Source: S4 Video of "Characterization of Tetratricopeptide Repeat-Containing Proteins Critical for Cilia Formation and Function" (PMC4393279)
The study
The authors ask whether genes for tetratricopeptide repeat-containing (TTC) proteins have roles in cilia. They knock down individual ttc genes in zebrafish embryos with antisense morpholinos injected at the one-cell stage, and examine the embryos and their cilia.

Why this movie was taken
It is one of a set of high-speed videos of cilia in the pronephric duct, one per condition (control morpholino and several ttc morpholinos). This one shows a living ttc9c morphant (4 ng morpholino) at 60 hours post fertilization, treated with PTU to block pigment and with BDM, and embedded in agarose. It is a single-panel, unstained greyscale transmitted-light view through a 63x oil objective; there is no fluorescent marker. Anterior is to the left. The red vertical line is drawn on and marks where a kymograph was taken. Captured at 200 frames per second (5 ms per frame), replayed at 30; the printed clock runs from 0 to 1050 ms. Scale bar 5 µm.

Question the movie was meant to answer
How, if at all, do the cilia in the pronephric duct move in a ttc9c morphant?

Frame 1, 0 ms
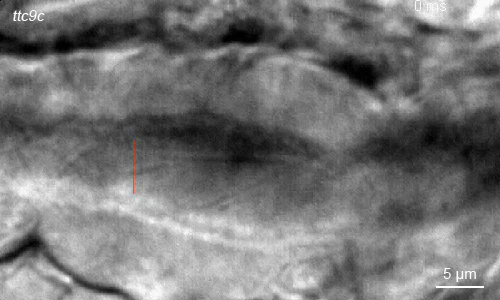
The pronephric duct is the embryo's kidney tubule: a single-layered epithelium around a narrow lumen, with motile cilia projecting from the apical surfaces of its cells into the fluid. In normal zebrafish, axonemal dyneins slide neighbouring microtubule doublets, bending each cilium in rapid waves, typically at tens of beats per second, which help drive urine posteriorly toward the cloaca. When these cilia fail, fluid often backs up and the tubule swells into cysts. This embryo received a morpholino against ttc9c, and the question is whether its cilia still bend, and with what rhythm and waveform. BDM inhibits muscle myosin, quieting heart and body movement without directly targeting dynein, so fast motion inside the lumen should mostly be ciliary.

Here the duct runs lengthwise, its epithelial walls flanking a lumen a few micrometres wide that the kymograph line appears to cross. Fine, faint streaks run roughly along the lumen, most clearly just posterior to that line; they are probably cilia lying along the duct axis, so some cilia seem to have formed. With only refractive contrast, their bases and full lengths cannot be traced. One 5 ms snapshot cannot distinguish beating cilia from stationary ones; the following frames must do that.

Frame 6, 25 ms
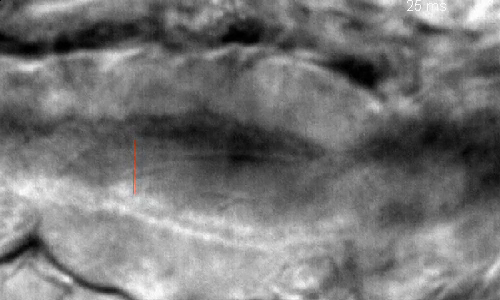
A long cilium, or a tight bundle moving as one, bends actively in this ttc9c morphant, so dynein-driven sliding has probably survived at least in part. It is rooted on the wall opposite the axial streaks. At 5 to 15 ms its base half lies low along that wall and its outer half slants posteriorly across the lumen. By 25 ms a fresh bend has lifted the base half by more than 1 µm while the part just posterior to it stays low. A bend that arises near the anchored end is hard to explain by fluid pushing a passive cilium, although flow from unseen neighbours is not excluded. The epithelial borders stay in place, which argues against the embryo or stage drifting.

The axial cilia change their arch only slightly, and a cilium crossing the kymograph line shifts by less than half a micrometre. In other zebrafish pronephric ducts a beat commonly lasts about 25 to 50 ms, so a full cycle could be close, but no return stroke has yet appeared. Frequency and reach remain undetermined.

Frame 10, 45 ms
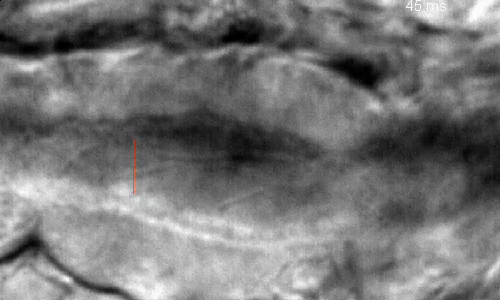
The bend travels along the long cilium away from its base, the clearest sign yet that the axoneme is beating rather than drifting in the fluid. Between 25 and 45 ms the base half arches right across the lumen, by several micrometres, until it nearly reaches the axial bundle. The low part just beyond that arch moves about 4 µm posteriorly, roughly 0.2 µm each millisecond. Its wall-side end barely moves, as expected for an axoneme anchored at a basal body. Dynein switching in sequence along the doublets would produce such a wave; a passive filament would more likely swing as a whole.

As the long cilium lifts away, a shorter, nearly straight shaft comes into clear view near the same wall, slanting posteriorly into the lumen. It is probably a second cilium that is not sharing the stroke, uncovered here rather than unbending. No part of the cycle has yet repeated, so the rate is unknown. The axial cilia lose some of their arch but shift little, and the steady walls again rule against tissue movement.

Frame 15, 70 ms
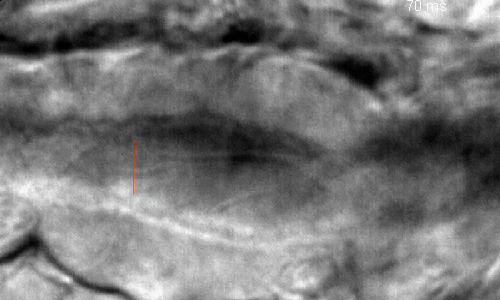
The long cilium carries the same bend on toward its tip and makes no second beat in these 25 ms, so its cycle is long compared with the 25 to 50 ms I expected. From 45 to 60 ms the raised base half stays close to the axial bundle while the outer half dips toward the opposite wall and slopes back down near the posterior end of this stretch of lumen. By 65 to 70 ms the outer end is rising again, and the base half has started to swing back toward its own wall. Opposite curvatures at the two ends at one moment are what a wave travelling from base to tip should give.

The shorter oblique shaft near the wall keeps its place and angle throughout, strengthening the view that it is a separate cilium, either immotile or moving out of view along the line of sight.

The axial cilia regain a slight arch through sub-micrometre shifts while the epithelium stays still. Whether this wave propels fluid effectively is not yet clear.

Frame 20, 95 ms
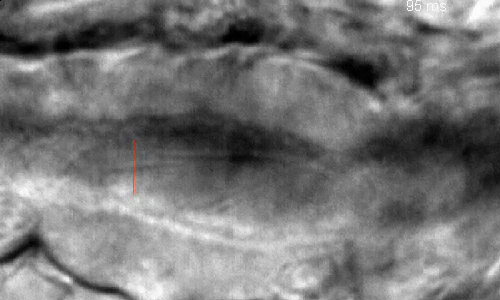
The long cilium makes its return stroke and nearly completes its first visible beat. From 70 to 95 ms the base half sweeps about 3 µm back toward its wall. At 90 ms the shaft is almost straight from base to the axial bundle, lying above and roughly parallel to the shorter oblique cilium, and 5 ms later its base part is already low against the wall. The change looks abrupt, but it continues a sweep of more than half a micrometre per frame. The pose at 95 ms is close to that near 5 ms, so one beat takes a little under 100 ms, about 10 per second. That is slower than many pronephric cilia reported elsewhere, though one cycle cannot establish a rhythm.

A different cilium, the one at the kymograph line, now makes its own excursion, bowing about half a micrometre toward the axial bundle from about 80 ms and peaking at 90 to 95 ms. Wide movement is therefore not confined to one cilium.

The axial cilia flatten slightly while the epithelium stays still.

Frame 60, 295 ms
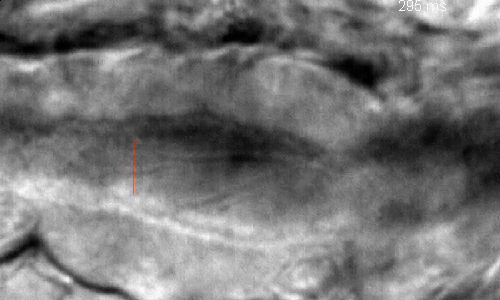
The long cilium repeats its beat in this ttc9c morphant, as expected if dynein drives it continuously rather than the fluid having been disturbed once. Its base half lies lowest along the wall near 105 and 205 ms and is almost there again at 295 ms. Between these times it arches toward the axial bundle, passes its bend posteriorly and sweeps back. Intervals of about 100 ms give a steady rhythm near 10 beats per second. The two side-by-side shafts at 285 to 295 ms are this cilium sweeping down past the shorter oblique one, which itself hardly moves.

The cilium at the kymograph line does not keep this rhythm. It settles back after its excursion at about 95 ms and then shows only small ripples, so two cilia within about 10 µm are behaving differently. Local control of dynein may differ between them, or one may be moving mostly along the line of sight.

The axial cilia shift about half a micrometre toward the opposite wall at roughly 125 to 150 ms, then return and make only smaller changes. The lumen neither widens nor narrows, so flow remains untested.

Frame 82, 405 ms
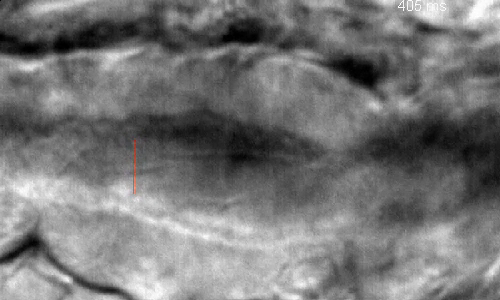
The long cilium completes another beat in this ttc9c morphant, with no sign of stalling, so dynein is probably still driving it. Its base half lies along the wall near 300 ms and again near 400 to 405 ms, so the interval remains about 100 ms. In between, the fresh bend lifts the base half by 320 to 325 ms, leaving a curve that crosses the short oblique cilium near 330 ms. That curve then moves posteriorly and reaches the far end of this stretch of lumen at about 350 to 360 ms. By 385 ms the base half is a straight shaft sweeping back toward the wall. The bend passes along most of the visible length, so the axoneme probably transmits dynein activity well beyond its base.

The cilium at the kymograph line stays nearly still, apart from a brief dip near 370 ms, so it is not following the long cilium's strokes. The axial cilia change their arch only slightly. The epithelium and lumen width stay constant, as expected over so short a time even if fluid transport were impaired.

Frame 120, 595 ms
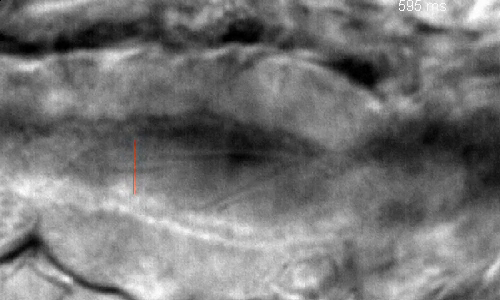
The long cilium keeps the same rhythm through two more beats in this ttc9c morphant, neither stalling nor losing reach. Its base half is lowest near 505 ms and almost there again at 595 ms, still about 100 ms apart. Bends again start near the base, as at 520 to 525 ms, and reach the posterior end by about 550 to 560 ms. By 590 to 595 ms two long shafts lie almost parallel, but only one is beating: the long cilium is sweeping down toward the shorter oblique one, which has held its place. The resemblance is a passing alignment, so it gives no evidence that neighbouring cilia bend together or are coupled by the fluid.

The cilium at the kymograph line becomes active again. It ripples slightly until about 500 ms, bows about half a micrometre toward the axial bundle near 545 ms, returns by 580 ms and starts out once more by 595 ms. Its dynein may be switching on intermittently, although movement through focus could contribute. The axial cilia, epithelium and lumen width are essentially unchanged.

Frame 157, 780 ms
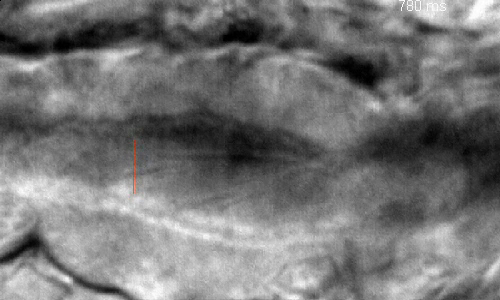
The long cilium continues its rhythm, now at roughly 90 ms per beat or 11 per second, with its base half lowest near 600, 690 and 780 ms. Near 710 to 720 ms it lifts off the wall, leaving only the short oblique cilium visible there. At 765 to 770 ms it sweeps back down, so the two shafts briefly look like a pair. The lift and return of the base half each take roughly 30 to 40 ms, so this wave shows no obvious fast effective stroke and slow recovery. A bend travelling from base to tip, as in many flagella, describes it better.

The cilium at the kymograph line makes its largest swings so far. It bows toward the axial bundle near 615 ms, away by 655 to 660 ms and about 1 µm toward it near 705 ms, then falls almost still after about 745 ms. Its peak arrives slightly later farther posterior, so its bends also travel that way.

The control recording from the same study shows cilia beating at about 38 per second. This cilium is clearly slower, but one embryo of each kind cannot tie that to ttc9c loss.

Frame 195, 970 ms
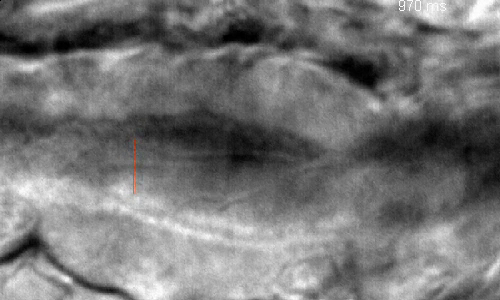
The long cilium repeats the same beat, so dynein is probably driving a sustained rhythm of about 11 per second. Its base half lies along the wall at 780 ms, near 870 ms and again near 960 ms. Between the last two, a new bend lifts it off by 890 to 895 ms, the low curve passes posteriorly at 900 to 910 ms, and the shaft sweeps back by 945 to 950 ms, alongside the unmoving short oblique cilium. The kink at 970 ms marks the next bend beginning at the base.

The cilium at the kymograph line keeps a different schedule. It is nearly still until about 890 ms, while the long cilium completes one beat and starts another. It then bows about 1 µm toward the opposite wall, farthest at 935 to 945 ms, and swings quickly back toward the axial bundle by 970 ms. Its swing is as wide as any it has made, so the earlier stillness did not reflect lasting loss of motility. Intermittent dynein activity could explain the pause, as could tilting out of focus. The axial cilia and tubule walls change little; flow remains unmeasured.

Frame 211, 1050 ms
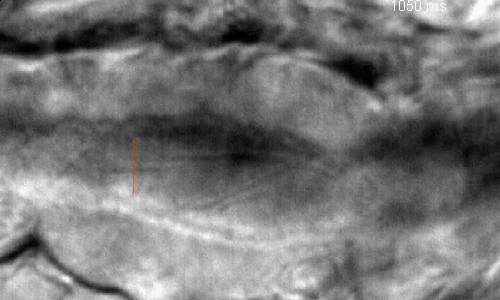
The long cilium completes one more beat in this ttc9c morphant, so its dynein-driven rhythm lasts to the end of the recording. A bend lifts its base half off the wall by 975 to 985 ms, passes posteriorly, and reaches the far end of this stretch of lumen by about 1015 ms. At 1035 to 1045 ms the base half sweeps down past the short oblique cilium, and at 1050 ms it lies almost against the wall again, close to 95 ms after it last did. Eleven beats fit into about 1050 ms, or 10.5 per second, with single beats lasting roughly 87 to 102 ms. Bends therefore start near the base and travel posteriorly to the outer end at a nearly regular pace.

The cilium at the kymograph line bows toward the axial bundle near 980 ms, away at about 1030 ms and back by 1050 ms. That last outward swing follows the one near 940 ms by about 90 ms, so it too beats near 11 per second when active, but it does not do so continuously.

These cilia are therefore motile at roughly a quarter to a third of the rate in the study's control recording, about 35 to 38 per second. Without replicates, a measure of knockdown or tracked flow, the cause and the effect on pumping remain unproven.

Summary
The pronephric duct's epithelial cells project motile cilia into a narrow lumen, where dynein-driven bending normally helps move fluid toward the cloaca. In this ttc9c morphant, cilia formed and some bend. Opposite the axial bundle, one long cilium (or tight bundle), visible over about 16 µm, beats throughout. Bends start near its anchored base and run posteriorly at roughly 0.2 µm per millisecond, sweeping it about 5 µm across the lumen. It beats 11 times in about 1050 ms (10.5 per second), with intervals of only 87 to 102 ms. A shorter oblique cilium beside it stays almost still, and the two look paired only when the long one sweeps past.

The cilium at the kymograph line is irregular. It makes one excursion near 95 ms, mostly ripples until about 500 ms, swings between about 520 and 745 ms, is nearly still until about 890 ms, then swings to the end. Its largest swings span nearly 2 µm. The axial cilia shift by about half a micrometre at most, and the walls stay fixed, excluding tissue drift.

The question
The cilia move, but slowly, and irregularly in at least one place. The long cilium is regular at 10.5 per second. At the line, bursts with about 65 to 95 ms between swings alternate with pauses of about 150 ms or longer; the kymograph shows this best (compare 125 to 500 ms and 745 to 890 ms with 600 to 740 ms and 900 to 1050 ms). In the study's control video, cilia at three places along the duct beat without pause at about 35 to 38 per second, so the cilia here beat three to four times more slowly. The movie therefore answers how these cilia move, but few are in focus and one embryo per condition cannot show that ttc9c loss causes the slowing, or that flow suffers.

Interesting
1. The long cilium is slow yet regular and passes bends along most of its length. Weaker or fewer dyneins could slow the beat without blocking propagation, but BDM could also contribute, since it inhibits mitochondrial respiration in mouse heart cells (PMC4760411). I am confident of the rate, unsure of its cause. Replicate controls and mRNA-rescued morphants, with and without BDM, then axoneme electron microscopy, would test it.

2. Neighbouring cilia are poorly coordinated: the long cilium keeps beating while the line cilium pauses and restarts with no consistent timing relative to it. Intermittent dynein regulation or weak fluid coupling could explain this, as could tilt through focus. I am moderately sure of the mismatch. Kymographs through both sites in longer recordings, and bead tracking, would test coupling and pumping.

3. The short oblique cilium stays still and the axial cilia barely change arch while their neighbour sweeps the lumen. They could be immotile, crowded in a multiciliated cell's bundle, or beating out of plane. My confidence in any explanation is low. Fast volumetric imaging of labelled cilia could separate these.

